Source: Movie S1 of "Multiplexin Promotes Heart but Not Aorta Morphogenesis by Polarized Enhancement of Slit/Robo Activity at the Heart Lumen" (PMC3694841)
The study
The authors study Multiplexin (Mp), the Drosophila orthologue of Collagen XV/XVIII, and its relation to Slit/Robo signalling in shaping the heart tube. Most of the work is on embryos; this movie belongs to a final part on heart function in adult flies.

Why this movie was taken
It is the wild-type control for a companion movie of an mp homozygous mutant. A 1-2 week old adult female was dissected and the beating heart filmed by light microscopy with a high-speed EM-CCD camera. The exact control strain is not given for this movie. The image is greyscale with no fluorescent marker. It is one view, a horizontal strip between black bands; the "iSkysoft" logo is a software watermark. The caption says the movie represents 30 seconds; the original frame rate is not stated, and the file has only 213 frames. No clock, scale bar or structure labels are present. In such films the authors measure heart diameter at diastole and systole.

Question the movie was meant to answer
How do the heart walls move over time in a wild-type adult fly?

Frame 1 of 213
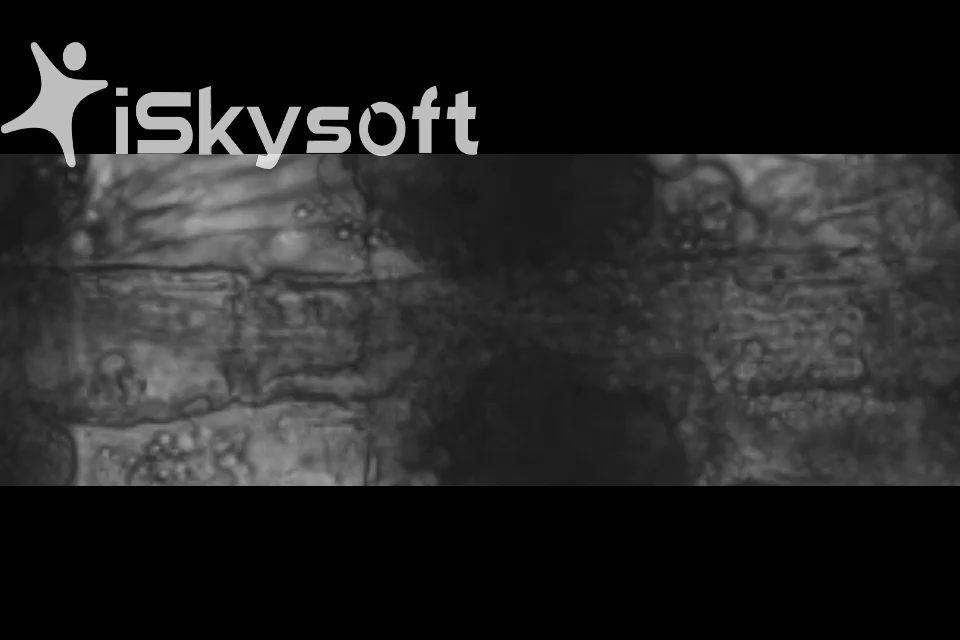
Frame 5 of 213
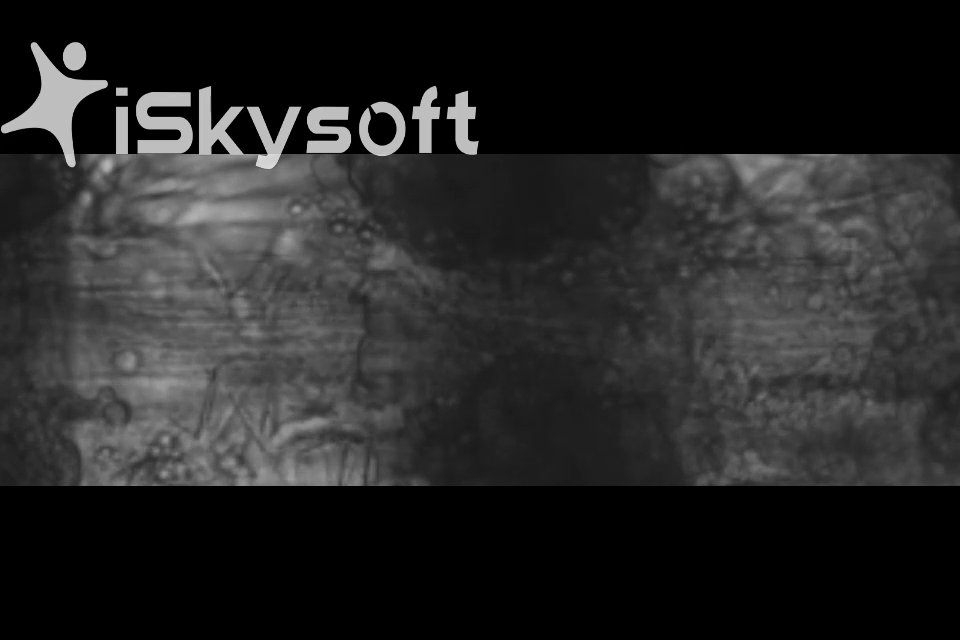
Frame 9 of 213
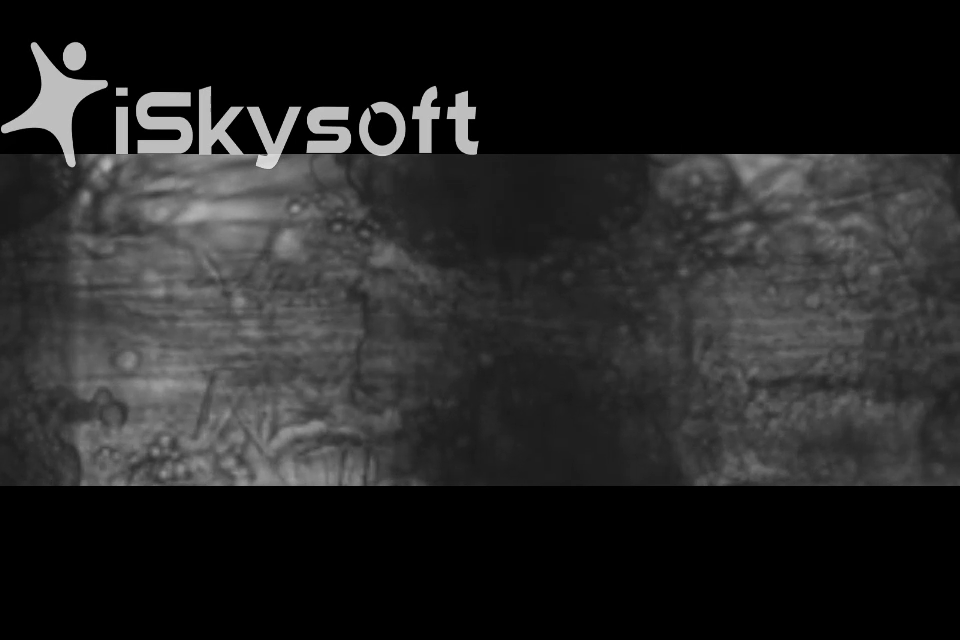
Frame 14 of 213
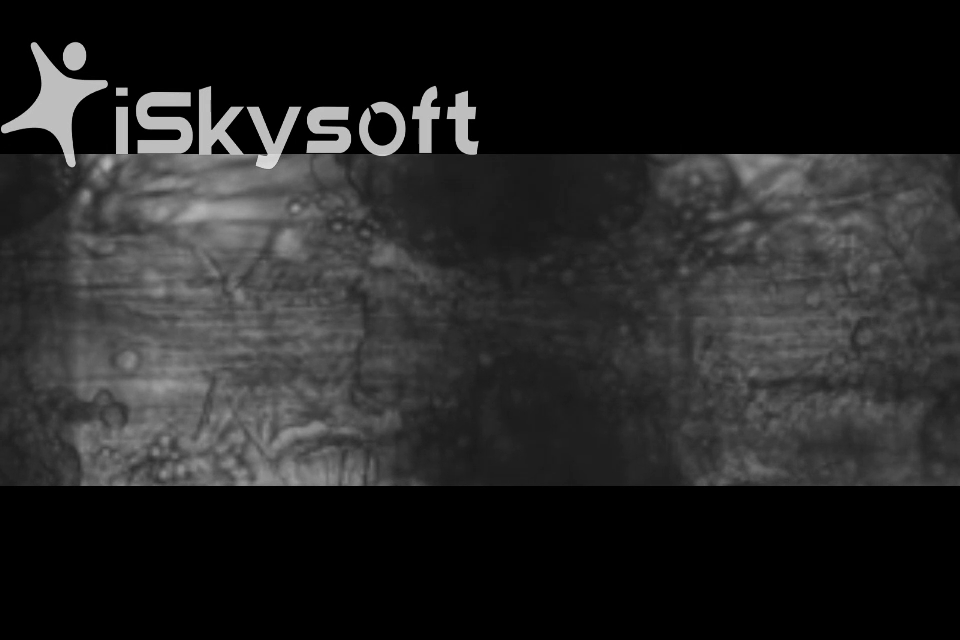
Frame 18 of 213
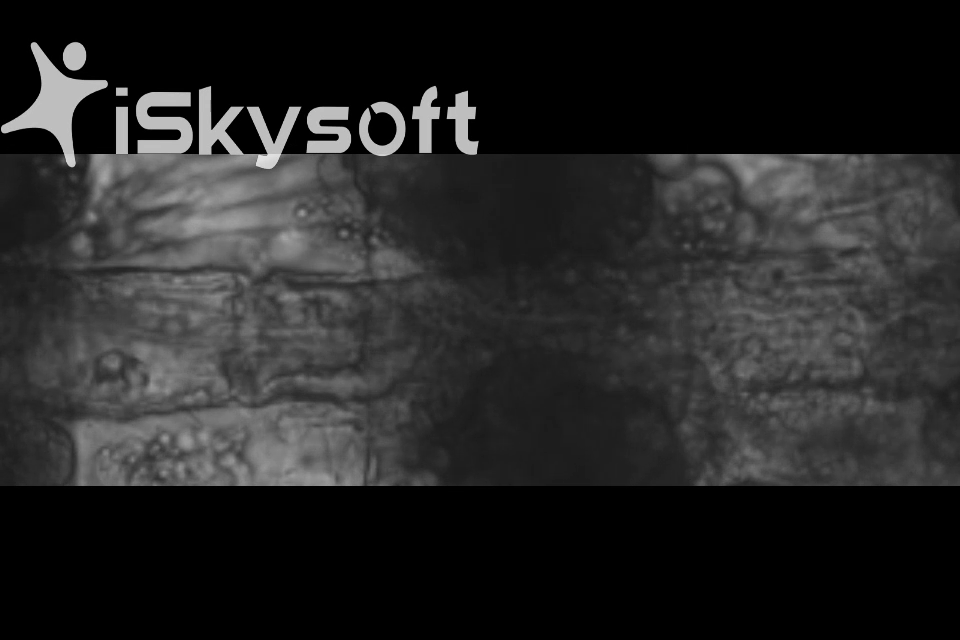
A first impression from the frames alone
Beat intervals alternate long-short (bigeminy-like) with a nearly constant pair sum. The kymograph shows contractions centred near frames 18, 37, 53, 72, 87, 106, 121, 139, 154, 173, 189 and 206. The intervals are about 19, 15-16, 19, 15, 19, 15, 18, 15, 19, 16 and 17. The pair sum stays near 34 frames, and the difference lies in diastole. A two-beat cycle this stable is not random variability and is not mentioned in the background. The pattern is less clean at both ends: the interval before frame 18 also seems long, and the last is intermediate. Inference: two coupled pacemaker sites may take turns, or recovery of calcium or pacemaker channels may alternate. Adult flies are known to have more than one pacemaker region and to reverse beat direction, so a short-coupled beat could start elsewhere. Uniform frame decimation could shift beats by only about one frame, so it does not explain a 3-4 frame alternation, but irregular frame loss cannot be fully excluded.

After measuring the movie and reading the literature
Fly heart alternates long and short pauses
In one control fly's exposed heart, all eleven measurable gaps between contractions alternate long and short, although every contraction travels the same way and looks almost the same; why this happens is not known.

What is missing comes first. This is one heart and eleven intervals, with no electrical or calcium record and no time stamps. The test most specific to interval memory found none: within each class, a longer interval was not reliably followed by a shorter one (r +0.33 and -0.45, n=5 each). The cause is therefore untested.

The alternation itself is clear. In the wild-type Movie S1, 11 of 11 intervals fall in long-short order, about 19 then 15 frames; successive changes oppose each other 9 of 9 times. Six long and five short intervals do not overlap. Random intervals matched this in 9 of 200,000 simulations, and the pattern fades from 4 to 2 frames.

The pause carries the alternation. Contractions are nearly, but not exactly, alike. After a short pause they are about a quarter-frame briefer, start 0.4 px less filled and reach a marginally stronger extreme (about 0.6%); most of these differences weaken when two twitch-affected beats are left out. Slightly reduced filling fits a shorter pause. There is no weak premature beat.

Could the file be at fault? Relaxation after each beat acts as a clock and runs equally fast in short and long pauses. Deleting four frames early in long pauses was plainly detectable; deleting them late was detected only narrowly, and a cut immediately before onset would be invisible. Such a cut would have to follow every second heartbeat, so I put artefact at about 8%. The caption's 30 seconds probably does not describe this file: published contraction times suggest 7-10 seconds.

The first reader proposed two pacemakers taking turns. At opposite ends they would reverse the wave. All 12 beats run left to right with equal lag, while five artificial reversals were all recovered. Two sources on the same side, coupled extra beats and 3:2 exit block remain open. The reader's other idea, alternating recovery, is possible (about 30%) but unproven.

The mp movie does not alternate in 6 intervals; one fly of each kind says nothing about genotype. The paper analyses fractional shortening only, and its Fig 6C wild-type trace is regular over 7 intervals read by eye; Fig S1 is embryonic. The nearest opened paper, PMC5459509, reports variable diastole in denervated fly hearts but scores it by SD, ignoring order. PMC3390356 shows that imposed interval oscillation is familiar in vertebrate cardiac dynamics. What remains new is one spontaneous case in one fly heart. Re-reading existing high-speed films for beat order would show whether it is common.

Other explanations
1. File artefact (about 8%). Against: no repeated frames; relaxation runs at the same speed in 5 of 5 fully measured short pauses before a timed onset (k 0.97-1.05) and in the long pauses (0.93-1.03). Positive control: deleting 4 frames early in five long pauses was obvious (offset 1-2: k 1.25-2.5). Offsets 3-4 gave k 1.03-1.20, rms 49-91 (real short pauses 8-28) and end values 264-277 (real short 210-229). Limits: late deletion (offset 6) was not caught by k or rms, only by the last-frame level, and that margin is narrow (short up to 246, long from 252). Frames cut exactly before onset on alternate beats would leave no trace in this test. That needs a cut locked to the heartbeat, which is implausible but not excluded.
2. Pacemakers at opposite ends, or beat reversal (<5%): 0 of 12 beats reversed; control detected 5 of 5. Two sources beyond the same edge are not excluded.
3. Coupled extrasystole from the same side (about 20%). For: short intervals vary less (SD 0.30 against 0.64), small differences in the beat after a short pause. Against: that beat is not weaker, and the difference fades.
4. 3:2 exit block of a hidden faster pacemaker (about 20%): would give constant pair sums; untestable.
5. Body twitch as cause (<3%): two twitches (frames about 58-72, after about 208); the interval spanning the first is an ordinary 18.97.
6. Random order (<1%): checks.

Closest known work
NEAREST, PMC5459509 (opened): semi-intact denervated young wild-type hearts beat at 1-3 Hz, systole 0.2-0.28 s, diastole 0.5-0.8 s and much more variable; arrhythmia scored as heart-period SD over median. Same: variation sits in diastole. Left as new: ordered long-short alternation, which SD ignores; shown here in one heart only.
PMC4087024 (opened): counts ectopic beats and asystoles in young and old flies; ectopic beats fall during or just after relaxation. Differs: here the early beat follows near-complete relaxation; no alternating intervals in the passages found.
PMC3390356 (opened): imposed long-short cycle-length oscillation causes alternans in rat monolayers and guinea pig hearts; its reference list includes a 1995 'Heart rate alternans' paper, so beat-interval alternation is a known kind. Differs: imposed pacing, vertebrate.
PMC12965717 (opened): cites innervated retrograde and anterograde beating. Differs: no direction change here.
PMC5362267, PMC3003684, PMC6789470 (opened): no alternating intervals in the passages found.

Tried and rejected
Opposite-end pacemakers or reversal (0 of 12 beats; control 5 of 5). Large strength alternation (only about 0.6%, and in the stronger-after-short direction). Frame loss early in diastole (deletion control); loss just before onset not excluded. Twitch as trigger. Chance ordering. My earlier statements that systole does not alternate and that return slope supports memory are withdrawn. One lower-edge end-systolic reading (402 px) is an outlier among 385-388, treated as a tracking failure and not used. Searches found no report in fly hearts; older papers outside the open collection could not be searched.

